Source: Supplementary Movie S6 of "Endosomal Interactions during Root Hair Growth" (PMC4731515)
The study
The authors use spinning disc time-lapse microscopy and particle tracking to describe where early and late endosomes are, and how they move, in root hairs of living Arabidopsis thaliana seedlings at different stages of root hair development.

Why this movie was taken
It follows individual late endosomes over time in a growing root hair of an untreated seedling. The single grey-scale channel is GFP-2xFYVE, which binds the lipid PI-3P, mainly in late endosome membranes; late endosomes appear as bright spots. The left part shows the root hair, with its tip at the upper left. The white box near the tip is enlarged in the inset at lower right. White arrows, in both views, mark endosomes the authors chose to follow. The printed clock runs from 9.0 to 45.2 s, about 0.2 s per frame. No scale bar is printed. The related figure uses both a projection of four z-slices (2 µm apart) and a single slice; which one this movie shows is not stated.

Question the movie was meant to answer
How do the marked late endosomes behave over time, in position, brightness and relation to each other?

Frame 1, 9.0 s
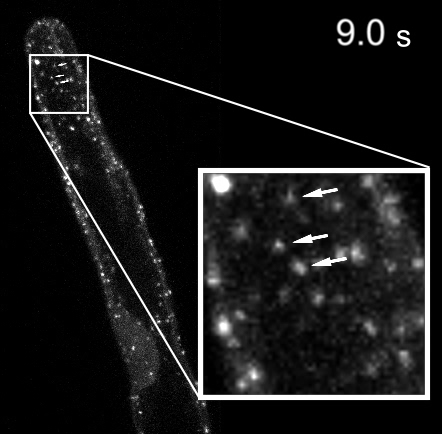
This root hair is a single epidermal cell that elongates at its dome, where secretory vesicles add membrane and wall while endocytosis retrieves membrane and cargo. Late endosomes (multivesicular bodies) carry part of that cargo to the vacuole. Their PI-3P, made by the kinase VPS34, recruits GFP-2xFYVE, so each spot's brightness reflects bound probe and depends on PI-3P, membrane area and focus. In root hairs generally, myosins moving on actin drive organelle transport and streaming, with finer, more dynamic actin near the tip.

At this moment late endosomes are spread through the subapical cytoplasm, but along the shank they line the flanks. The dark core there is probably the central vacuole, which confines cytoplasm to a thin cortical layer. The smooth, diffuse swelling farther back is probably the nucleus holding unbound probe, though a cytoplasmic pocket could look similar.

The three marked endosomes are separate: the one nearest the tip is faint, and the two behind it are brighter and closer together. A much brighter body beside the flank may be a large endosome or an unresolved cluster. The recording will test whether the marked endosomes travel independently, pause, associate or fuse; one frame cannot show motion or growth.

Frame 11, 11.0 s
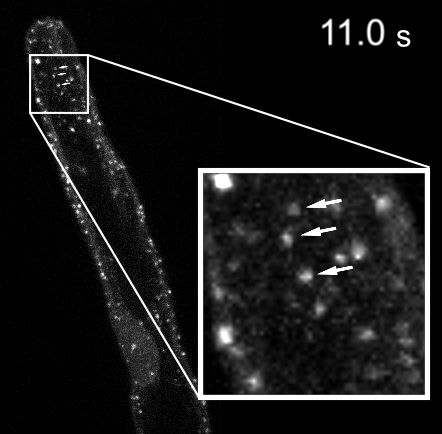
The marked late endosomes are moving independently, so the two that were neighbours at the start are no longer the closest pair. The one nearest the tip creeps steadily toward the shank, while the middle one hovers until about 10.4 s and then shifts tipward, narrowing the gap between them by over a third. The third moves toward the shank and away from the middle one. All three remain separate, with no lasting brightness change that would suggest fusion or a change in PI-3P.

Several unmarked endosomes also shift shankward, but the very bright flank body and a closely spaced pair barely move, so neither specimen drift nor uniform streaming explains this. Each step covers only a small fraction of the hair's width. Slow, mixed-direction motion suggests local jostling or brief tethering in the fine subapical actin, rather than sustained myosin runs along cables, though actin is unlabelled here. The approach could still be chance, and depth separation is unresolved. The dome does not visibly advance, as expected over two seconds.

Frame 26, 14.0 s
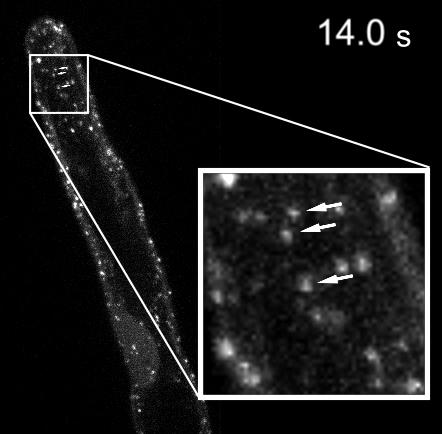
The two marked late endosomes nearer the tip draw together until about 12.0 s, mainly because the front one moves shankward. They then stay separate at a roughly constant, slightly fluctuating spacing, about a quarter closer than at 11.0 s. The approach has stalled without fusion: this fits weak tethering or shared confinement in the actin meshwork, although chance proximity remains possible. The front endosome fades almost into the background at 11.6-11.8 s, then recovers and ends slightly brighter than before. Such a quick loss and return fits a dip out of focus better than a loss and gain of PI-3P.

The third slips slightly tipward until about 11.8 s, then moves shankward, mostly by 13.4 s, widening its distance from the middle one. The unmarked pair, which barely moved earlier, now drifts the same way with its members together, as do the endosome behind the third and one on the flank. This suggests slow local cytoplasmic flow superimposed on individual movement. The brightest flank body instead shifts slightly tipward, so the whole hair is not simply drifting.

A faint patch beside the front endosome resolves into two spots, through separation or a change in depth.

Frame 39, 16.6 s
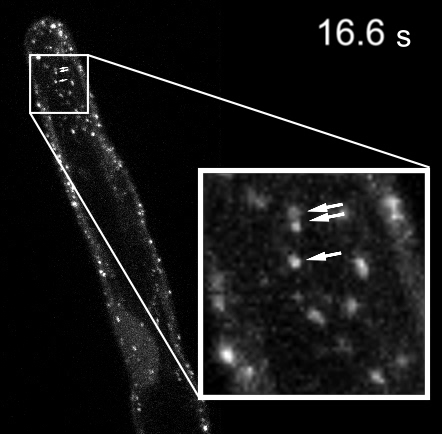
The middle and third marked endosomes now converge on the front one, which hardly moves. The third reverses its earlier shankward course, moving tipward mostly between about 14.4 and 15.4 s before slowing. The middle one holds nearly the same spacing until about 15.8 s, then closes in, so by 16.6 s the front two signals touch, though two centres remain. This is close apposition, possibly docking; vertical overlap is not excluded, and fusion is not shown. The front endosome looks dimmer and more diffuse at the end, perhaps because it is leaving focus, so this does not establish PI-3P loss.

Meanwhile the unmarked pair splits: its inner member moves shankward while its partner stays put, so their earlier shared drift did not reflect a stable link. Neighbours travelling in opposite directions weaken the idea of one local flow carrying them all. Short myosin-driven runs on differently oriented actin filaments, alternating with tethering, are a plausible cause, but neither is labelled.

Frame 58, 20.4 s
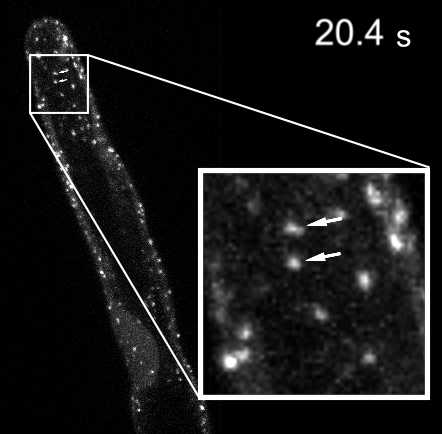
The front and middle marked late endosomes stay in contact and pivot around each other until they can no longer be told apart. Their two centres lie along the hair's axis at 17.2 s and nearly across it by 18.6 s, then form one body from about 19.2 s. That body broadens at 19.8 s and is elongated again by 20.4 s. Its total GFP-2xFYVE signal matches the sum of the two endosomes before they merged, so no PI-3P membrane was visibly gained or lost. Fusion would give that sum, but so would two tethered endosomes overlapping below the resolution limit, so brightness cannot choose between them. What might tether them is a guess: in plants CORVET is known to link multivesicular bodies to the vacuole and HOPS to link vacuoles to each other [PMC12716901]. Whether they separate again will help decide.

The third stops converging and holds its distance, still separate. Elsewhere, one unmarked endosome travels steadily shankward past a nearly stationary neighbour. Along the flank, what is probably a single bright endosome covers nearly a third of the hair's width shankward between 18.6 and 20.4 s. That resembles a myosin-driven run along cortical actin, unlike the pair's local pivoting.

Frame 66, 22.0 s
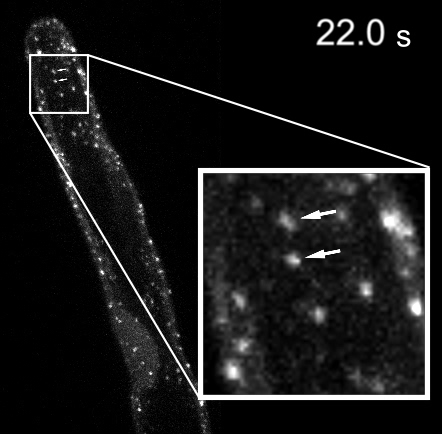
The front pair of late endosomes probably has not fused. Two centres reappear at 20.6 s, so the single body seen from about 19.2 s was more likely a close overlap. The pair merges again into one compact, bright spot at 21.2 s, then lengthens along the hair and dims by 22.0 s. The repeated changes of shape suggest two tethered endosomes rolling around each other and through focus, although brief contact with some membrane exchange cannot be excluded. The third approaches slightly until 21.2 s; the pair then shifts tipward and the gap widens again, so it has not joined them.

Along one flank, a bright late endosome, probably the runner noted earlier, keeps moving shankward, about another third of the hair's width in 1.6 s. Its sustained, directed run supports myosin-driven transport along cortical actin. On the opposite flank, another endosome advances tipward while central neighbours barely move, so local tracks and tethers, rather than bulk flow alone, probably set each endosome's motion.

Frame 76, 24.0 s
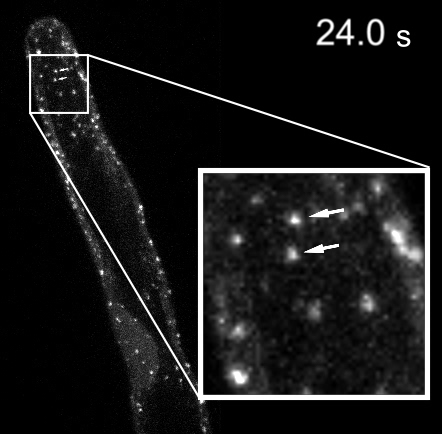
The marked late endosomes stay close without joining. The front body and the third narrow their gap until about 23.0 s, widen it by 23.6 s and partly close it again, which looks like jostling within a local actin mesh or loose tether rather than a directed approach.

The front body, still elongated early on, is mostly compact from about 23.4 s, hardly wider than a single endosome, and shows no two separate centres. Its centre is brighter than when it first merged, but its total signal is unchanged, so the same PI-3P membrane now sits in a smaller spot. This makes my "probably has not fused" less secure: fusion, or overlap closer than the resolution limit, now remain about equally plausible. Staying compact, rather than gaining signal, is what would favour merger.

Along one flank, an endosome travels tipward by over a quarter of the hair's width, mostly before 23.4 s, then slows. On the opposite flank, the earlier runner continues shankward out of the enlarged region, and the bright cluster near it creeps the same way. These opposed flank movements fit myosin transport on differently oriented actin cables, though bidirectional streaming could contribute.

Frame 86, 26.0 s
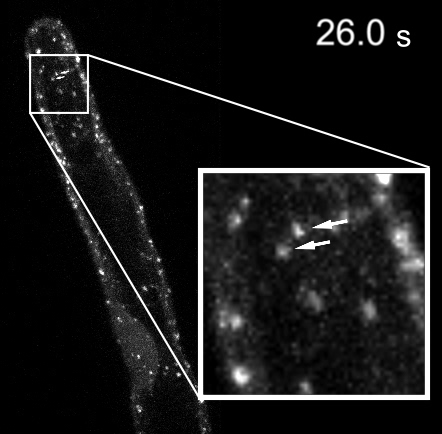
The front and third marked late endosomes are closing on each other, mostly because the front one moves shankward. Their gap narrows by about a quarter, nearly all of it before 25.4 s. It then levels off as the third slips toward the nearer flank, tilting the pair's axis. This stalled approach resembles the one before the first two endosomes met, so a weak tether or shared pocket in the actin meshwork may hold them, although independent movement could do the same.

The front body changes outline without showing two lasting centres, which favours fusion slightly over a very close overlap. Both marked endosomes look dimmer at 26.0 s, more likely through focus than rapid PI-3P loss.

Two central unmarked endosomes barely move, so bulk flow is not bringing the marked ones together. Endosomes on the nearer flank shift modestly tipward, while a bright one on the opposite flank moves shankward into the enlarged region, consistent with oppositely directed cortical transport.

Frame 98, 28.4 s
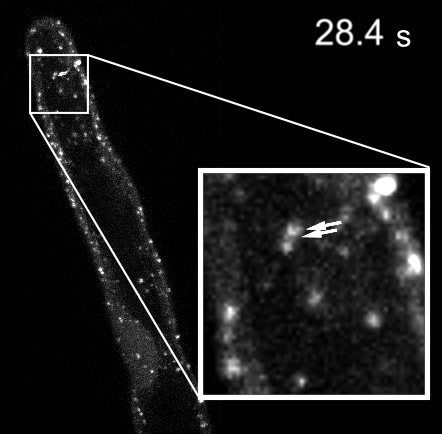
The front and third marked late endosomes resume their approach and come into contact, probably docking as the first two appeared to. Both contribute: the third edges tipward and inward from the near flank, while the front one shifts toward it. Their gap shrinks by about 40%, nearly all by 27.6 s, then holds at touching distance with two centres still visible, as their shared axis swings closer to the hair's long axis. Contact with little further closing fits tethering better than completed fusion, though overlap in depth could look the same. Their brightness flickers from frame to frame without a trend, as expected for two endosomes that meet but do not exchange PI-3P with the cytosol.

A central neighbour hardly moves and another drifts slightly shankward, so shared flow does not explain the meeting; brief myosin pulls or confined jostling in actin could. Near-flank endosomes creep tipward while the very bright opposite-flank body edges shankward, continuing the opposed cortical movements.

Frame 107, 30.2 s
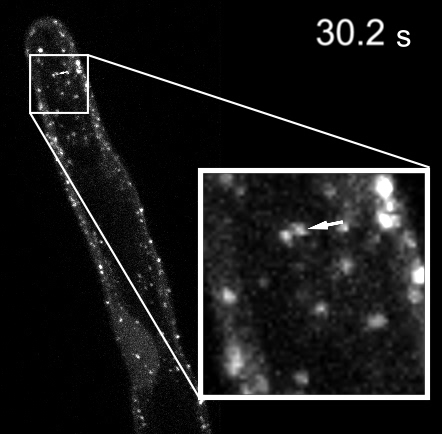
The front body and the third late endosome stay in contact and pivot around each other, repeating what the first two did after they met. Their shared axis, largely along the hair at 28.6 s, swings through roughly 45° to lie nearly across it by 29.4 s, while the centres draw closest together. Two centres are clear again at 30.2 s, so this contact has not become completed fusion, even though the two arrows now coincide. A tether that holds the membranes while the surrounding cytoplasm and actin jostle them would explain rotation without separation, although partial overlap in depth is still possible. It is the two reopened centres, not brightness, that argue against fusion here, since the summed signal would be the same either way.

Two central neighbours drift slightly shankward while the pair hardly travels, which again argues for local restraint. Near-flank endosomes continue tipward and a bright one on the opposite flank moves shankward. Beside the brightest flank body, a shankward companion brightens and becomes distinct, supporting the idea of a cluster, though focus could contribute.

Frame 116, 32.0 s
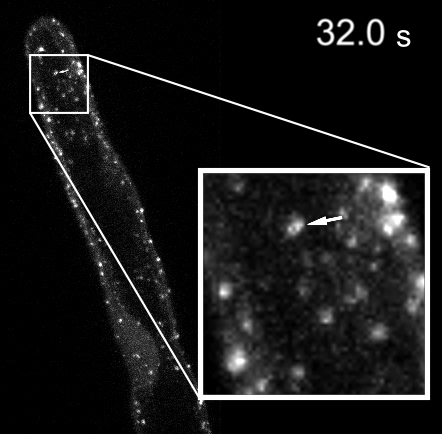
The front body and third late endosome pull in from two centres to one compact signal, the closest they have been. At 30.2 s they lie side by side, and by 30.6-31.0 s they form a short oblique rod that shortens to a single body from about 31.4 s. Fusion is now plausible. Tight tethering with overlap in depth is equally so, because this pair has closed up and reopened before, and the body is still longer than a single endosome. The mottled, slightly hollow outline at 32.0 s is near the noise, so I would not read it as a resolved limiting membrane.

The body edges tipward while several central endosomes drift shankward, so local flow is not carrying it; a tether to actin or a brief myosin pull could hold it apart. Faint endosomes appear among these neighbours, probably entering focus. On the far flank, the bright bodies creep shankward, and the lower one's lobes rearrange, which strengthens the reading of a cluster.

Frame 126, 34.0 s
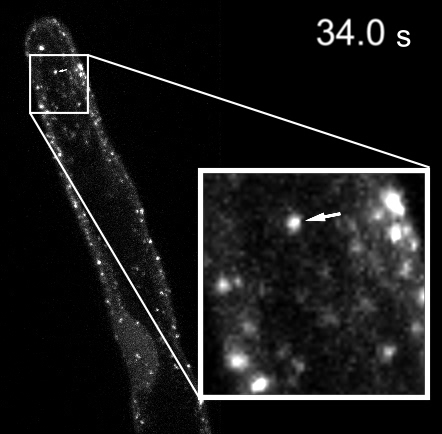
The front body and third late endosome open up once more and then close, so the single compact signal at 32.0 s was probably not completed fusion. Two lobes lie along the hair at 32.6 s and show again at 33.4 s. The body then shortens into a round spot, brighter at its centre than at 32.0 s, by 34.0 s. Merger is again possible, but two tethered endosomes stacked in depth would also look small and bright, and only persistence would separate these. The pair hardly travels, as expected if it is locally restrained.

Several central endosomes fade, most likely by leaving focus, while one nearer the far flank steps shankward. The bright far-flank bodies also keep creeping shankward and their lobes rearrange again. Along the near flank, a bright endosome enters the enlarged region from about 33.4 s and heads tipward toward a neighbour that is almost stationary. That selective run fits myosin transport on cortical actin better than uniform streaming.

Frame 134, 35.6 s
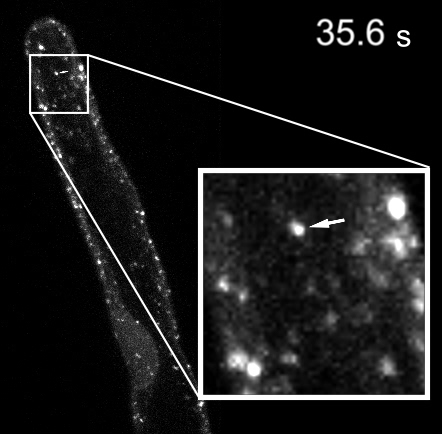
The front body and third late endosome stay together as one bright body, only slightly wider than a single endosome. It broadens across the hair at 34.6 s, where a shallow notch is barely above the noise, then turns oblique by 35.6 s. No clear second centre returns, unlike at 32.6 and 33.4 s. Fusion therefore gains a little ground, although two tightly tethered endosomes, closer than the resolution limit, could still look like this. The body slips only slightly shankward, as expected if it is locally held.

Along the near flank, two endosomes run tipward while their neighbours hardly move. The bright incoming one narrows its distance to the endosome ahead by over a third and is nearly touching it by 35.6 s. A fainter one farther ahead sets off at about 34.4 s, covers over a tenth of the hair's width and also closes on a stationary endosome. Runs along cortical actin may be delivering one endosome to another, though either could simply pass.

On the far flank, the brightest body edges shankward and rounds up, while the one behind it spreads into several lobes by 35.4 s, further supporting a loose cluster.

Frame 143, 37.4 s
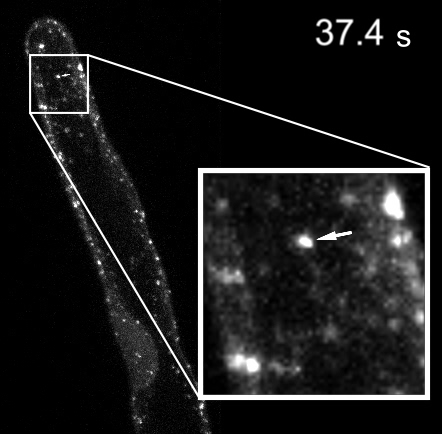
The front body and third late endosome now travel as one unit, a little more in favour of fusion. They stay one bright centre throughout, turning from oblique to nearly transverse by 36.6 s and ending as a short oblique ellipse. No second centre reopens, but 1.8 s is brief and a tightly tethered pair could look the same.

The body slips shankward by under a tenth of the hair's width, fastest after 37.0 s, and a faint central neighbour moves about as far in the same direction. Local cytoplasmic flow therefore probably contributes here, weakening my reading of steady local restraint.

On the near flank, the incoming endosome slows once it reaches its neighbour. They sit side by side, touching, with two centres, as if captured rather than passing. Two fainter endosomes ahead also close into one bar. A farther endosome leaves the enlarged region shankward. Tipward motion along one flank with shankward motion elsewhere fits circulating streaming driven by myosins on actin, alongside individual runs.

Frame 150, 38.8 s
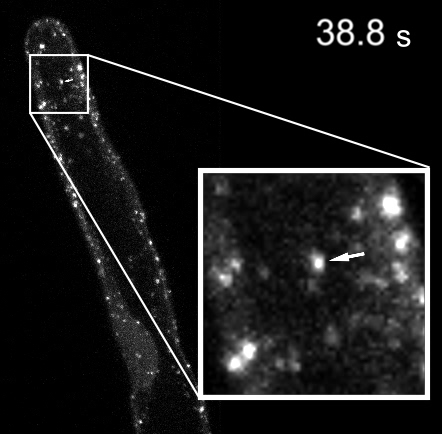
The front body and third late endosome continue shankward as a single unit, now moving faster, which supports fusion a little further. They cover a bit over a tenth of the hair's width, about half of that after 38.4 s. The body turns from round to oblique and back to compact without reopening into two centres, although a tight tether remains possible. A faint spot appears just ahead of it late on, probably another endosome entering focus.

A faint central neighbour a short way shankward barely moves, so the shared flow I suggested at 37.4 s is less likely than a brief myosin-driven pull on actin. Another faint endosome near the far flank also shifts shankward.

On the near flank, the captured pair stays in contact while its inner member swings tipward around the other, blurring into one rod at 38.2 s before two centres return. The fainter bar ahead also reopens into two. Pivoting contact without fusion therefore recurs elsewhere in this cell.

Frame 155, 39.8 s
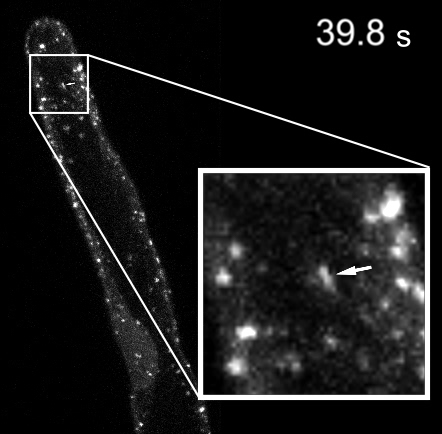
The front body and third late endosome keep moving shankward together, but they lengthen into a dim rod, so the support for completed fusion weakens. The rod lies roughly along the hair by 39.8 s, dimming mostly after 39.2 s, and no two clear centres return. It could be tethered endosomes strung out again, or one fused endosome being pulled by myosin; leaving focus probably explains part of the dimming better than rapid PI-3P loss. It travels under a tenth of the hair's width while a faint shankward neighbour barely moves, which still favours a local pull over shared flow.

On the near flank, the pair I called captured comes apart: its inner member runs tipward, nearly doubling the gap, while its partner stays almost still. The fainter pair ahead also separates. These contacts were therefore transient, probably broken by actin-based transport. On the far flank, a small endosome moves outward from about 39.2 s until it touches the brightest body, another possible docking.

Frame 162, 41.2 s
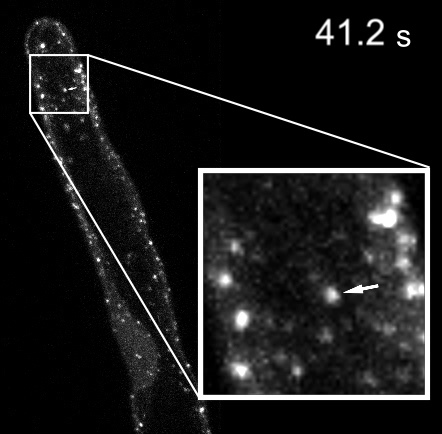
The front body and third late endosome gather from a dim rod back into one bright, compact spot, so the lengthening at 39.8 s was not the start of lasting separation. The body broadens at 40.0 s, stretches along the hair again by 40.6 s, then tightens from 40.8 s. Its brightening coincides with this compaction and eases by 41.2 s, so focus or overlap explains it better than new PI-3P. Fusion and a flexible tether both remain possible.

The body still creeps shankward by roughly a tenth of the hair's width, while the faint central neighbour edges slightly tipward. Their gap shrinks by about a third, again favouring a local actin-based pull over shared flow, and perhaps preceding another encounter.

On the near flank, the released endosome continues tipward, widening the gap behind it by over a third. On the far flank, the small endosome blends into the brightest body by 40.0 s, but a tipward lobe separates by 41.0 s. That body therefore behaves as a loose cluster; which member emerged is unclear.

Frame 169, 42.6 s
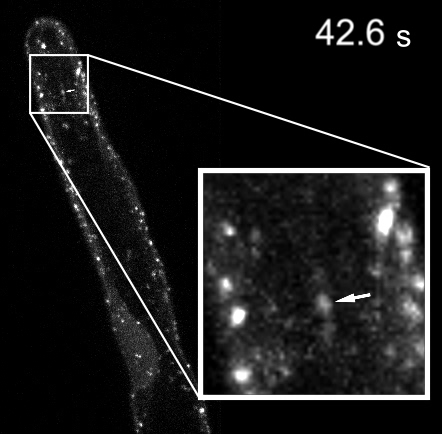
The front body and third late endosome remain one unit and creep toward the near flank and slightly shankward, by about a twentieth of the hair's width. They stay compact and fairly bright until about 41.8 s, then dim and spread without showing two clear centres, so departure from focus is likelier than rapid PI-3P loss. Fusion and tethering are still not separated. The faint shankward neighbour edges slightly tipward, and the gap narrows by about a third; a close encounter is possible, but they are not in contact.

On the near flank, the released endosome's tipward run slows to a near stop. The endosome ahead of it slips slightly back shankward, so their gap narrows by about a quarter, while a fainter one still farther ahead continues tipward and leaves both behind. Such selective stopping fits intermittent myosin-actin engagement better than uniform streaming.

On the far flank, the brightest body swings from across the hair to along it, mostly after 42.2 s, while its tipward lobe draws farther away, consistent with a cluster rearranging and losing a member.

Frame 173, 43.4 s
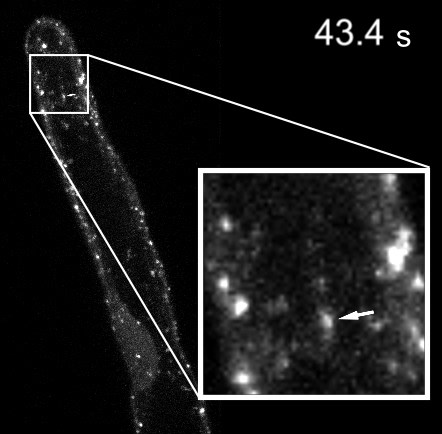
The marked body, now the front and third late endosomes together, meets the faint shankward neighbour, making this the third apparent docking along its path. The marked body supplies nearly all the motion, moving shankward by just under a tenth of the hair's width. Their gap almost halves, mostly by 43.0 s, then holds at touching distance with the neighbour still visible as a tail. As at the two earlier meetings, approach followed by stalled closure fits tethering, though overlap in depth remains possible. The body brightens slightly and tightens again, so its dimming at 42.6 s was probably focus.

On the far flank, the brightest body slides shankward by about a sixth of the hair's width against outer companions that hardly move, and their signals merge into one lobed mass. Its departed tipward lobe edges the other way. Such opposed motion fits separate myosin-driven pulls on cortical actin; contact is clear, fusion is not.

On the near flank, one endosome moves tipward toward a stationary neighbour.

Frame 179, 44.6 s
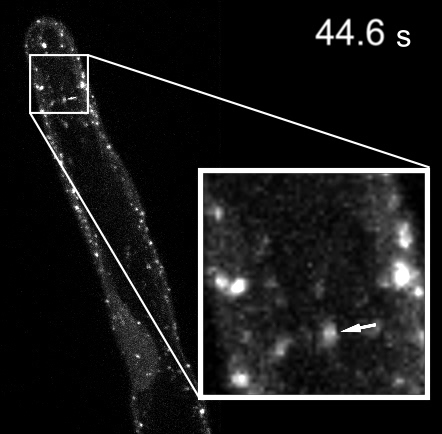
The marked body keeps its contact with the faint neighbour, and the merged signal moves shankward by about a twentieth of the hair's width. The neighbour's tail blurs into an elongated signal at 43.6 s; the body compacts, becomes a lobed rod at 44.2 s, then shortens and broadens by 44.6 s. This repeats the rolling after earlier meetings, so tethering and overlap remain as likely as fusion. A faint thread toward another dim endosome appears around 44.0-44.2 s and vanishes; it is too near noise to call a membrane tubule.

On the far flank, the brightest body moves shankward away from its tipward companion, and they are clearly separate by 44.6 s. Their merged signal at 43.4 s was therefore transient contact. The body now touches the endosome behind it.

On the near flank, the mover reaches its almost stationary neighbour, narrowing their spacing by about a third, mostly by 44.4 s. A myosin-driven run on cortical actin, ending at a tethered neighbour, is plausible.

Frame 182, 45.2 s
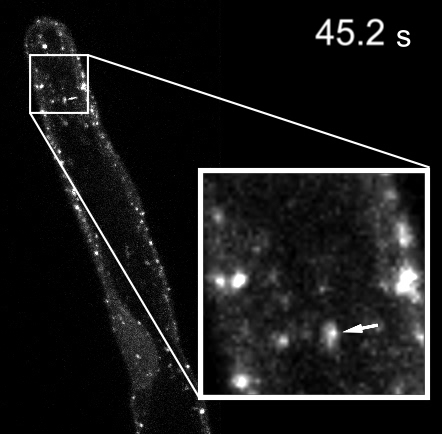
The marked body stops travelling but lengthens again along the hair, so its shortening at 44.6 s was another transient overlap or reorientation. It stretches by 44.8 s, dims at 45.0 s and recovers by 45.2 s, which fits a passage through focus better than a rapid loss and regain of PI-3P. Tethered endosomes lying end to end, or one fused, elongated endosome, could both look like this.

On the near flank, the endosome that reached its neighbour swings slightly tipward around it at constant spacing. Their two centres stay distinct, showing contact without fusion. On the far flank, the brightest body slides shankward and blends with the endosome behind it, while its tipward companion stays put and their gap widens by about a quarter.

The recording ends with repeated approach, contact and pivoting, consistent with reversible tethering and intermittent actin-myosin pulls. The marked endosomes stay together longest, but fusion remains unproven: with one label, their summed signal is the same whether the membranes are joined or only touching.

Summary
In this root hair, late endosomes carry endocytosed cargo toward the vacuole, and GFP-2xFYVE reports their PI-3P. In root hairs generally, myosins on actin move such organelles. Here, slow jostling, pauses and short directed runs alternated.

Three marked endosomes began apart (9.0 s). The front two approached, stalled from 12.0 s, touched by 16.6 s and pivoted until they could not be separated (19.2 s). Two centres reappeared at 20.6 s, then closed, and by 23.4 s the pair was hardly wider than one endosome. The third made contact by 27.6-28.4 s and repeated this behaviour, with two lobes last clear at 33.4 s. From 34.0 to about 39.2 s the joint body stayed compact, its centre brighter than any marked endosome before it met the others. From about 37 s it travelled roughly half a hair width shankward, loosening into a rod and mottled patch at 39.8-40.6 s and compacting again. It touched a faint unmarked endosome by 43.4 s and was still elongated at 45.2 s.

Flank endosomes ran in opposite directions while neighbours stood still, which favours individual transport with local tethering, perhaps with some streaming. The dome did not measurably advance in 36 s.

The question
Partly answered. The marked late endosomes first move independently (9.0-11.0 s), then meet in sequence: front and middle (16.6-19.2 s), then the third (27.6-28.4 s). They pivot in contact and later travel as one unit (37-45.2 s). These changes in position and association are clear.

Their signals add up: the front pair's total is the same before and after merging, and the total of all three did not rise when they closed up. Only the central brightness rose, because the same signal was packed into a smaller spot. Fusion and tight overlap both predict this, so brightness does not separate them.

Shape is more informative but still not decisive. Two centres returned at 20.6, 30.2, 32.6 and 33.4 s after apparent merging. The compact phase, over five seconds and only slightly wider than one endosome, favours fusion or a very tight hold. In one of the study's companion movies, two contacting late endosomes labelled with YFP-RabF2a stayed clearly elongated during about 5 s of contact, then parted. The loosening at 39.8-40.6 s argues the other way. The arrows falling from three to two to one record the authors' tracking, not independent proof of merger.

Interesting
1. Contacting endosomes pivot, reopen and close again, and an unmarked near-flank pair touched at 37.4 s and parted by 39.8 s. Reversible tethering, with or without later fusion, could explain this. I am fairly sure of the contacts, unsure of the mechanism. In plants, CORVET is known to tether multivesicular bodies to the vacuole and HOPS to tether vacuoles to each other [PMC12716901], so a tether between late endosomes is a guess. Two-colour or photoconverted endosomes would reveal membrane mixing; CORVET or HOPS mutants would test tethering.

2. The joint body hardly travelled until about 35.6 s. From 37.4 to 42.8 s it moved about a third of a hair width shankward, while a nearby faint endosome ended almost where it began. Association might precede release from restraint or recruitment of myosin. Confidence is low, from one example. Tracking many pairs with labelled actin, and in myosin mutants or latrunculin, would test it.

3. The dome's outline shifted by only about 1% of the hair's width. Growing wild-type hairs have averaged 1.3-1.5 µm per minute [PMC3792037], which would be close to 1 µm here, or nearly a tenth of a hair assumed to be 10 µm wide. This hair may have been growing slowly or been between growth pulses, so the endosome encounters need not depend on fast tip advance. Confidence is moderate for the stillness, low for the reason; a longer recording with a scale would decide.

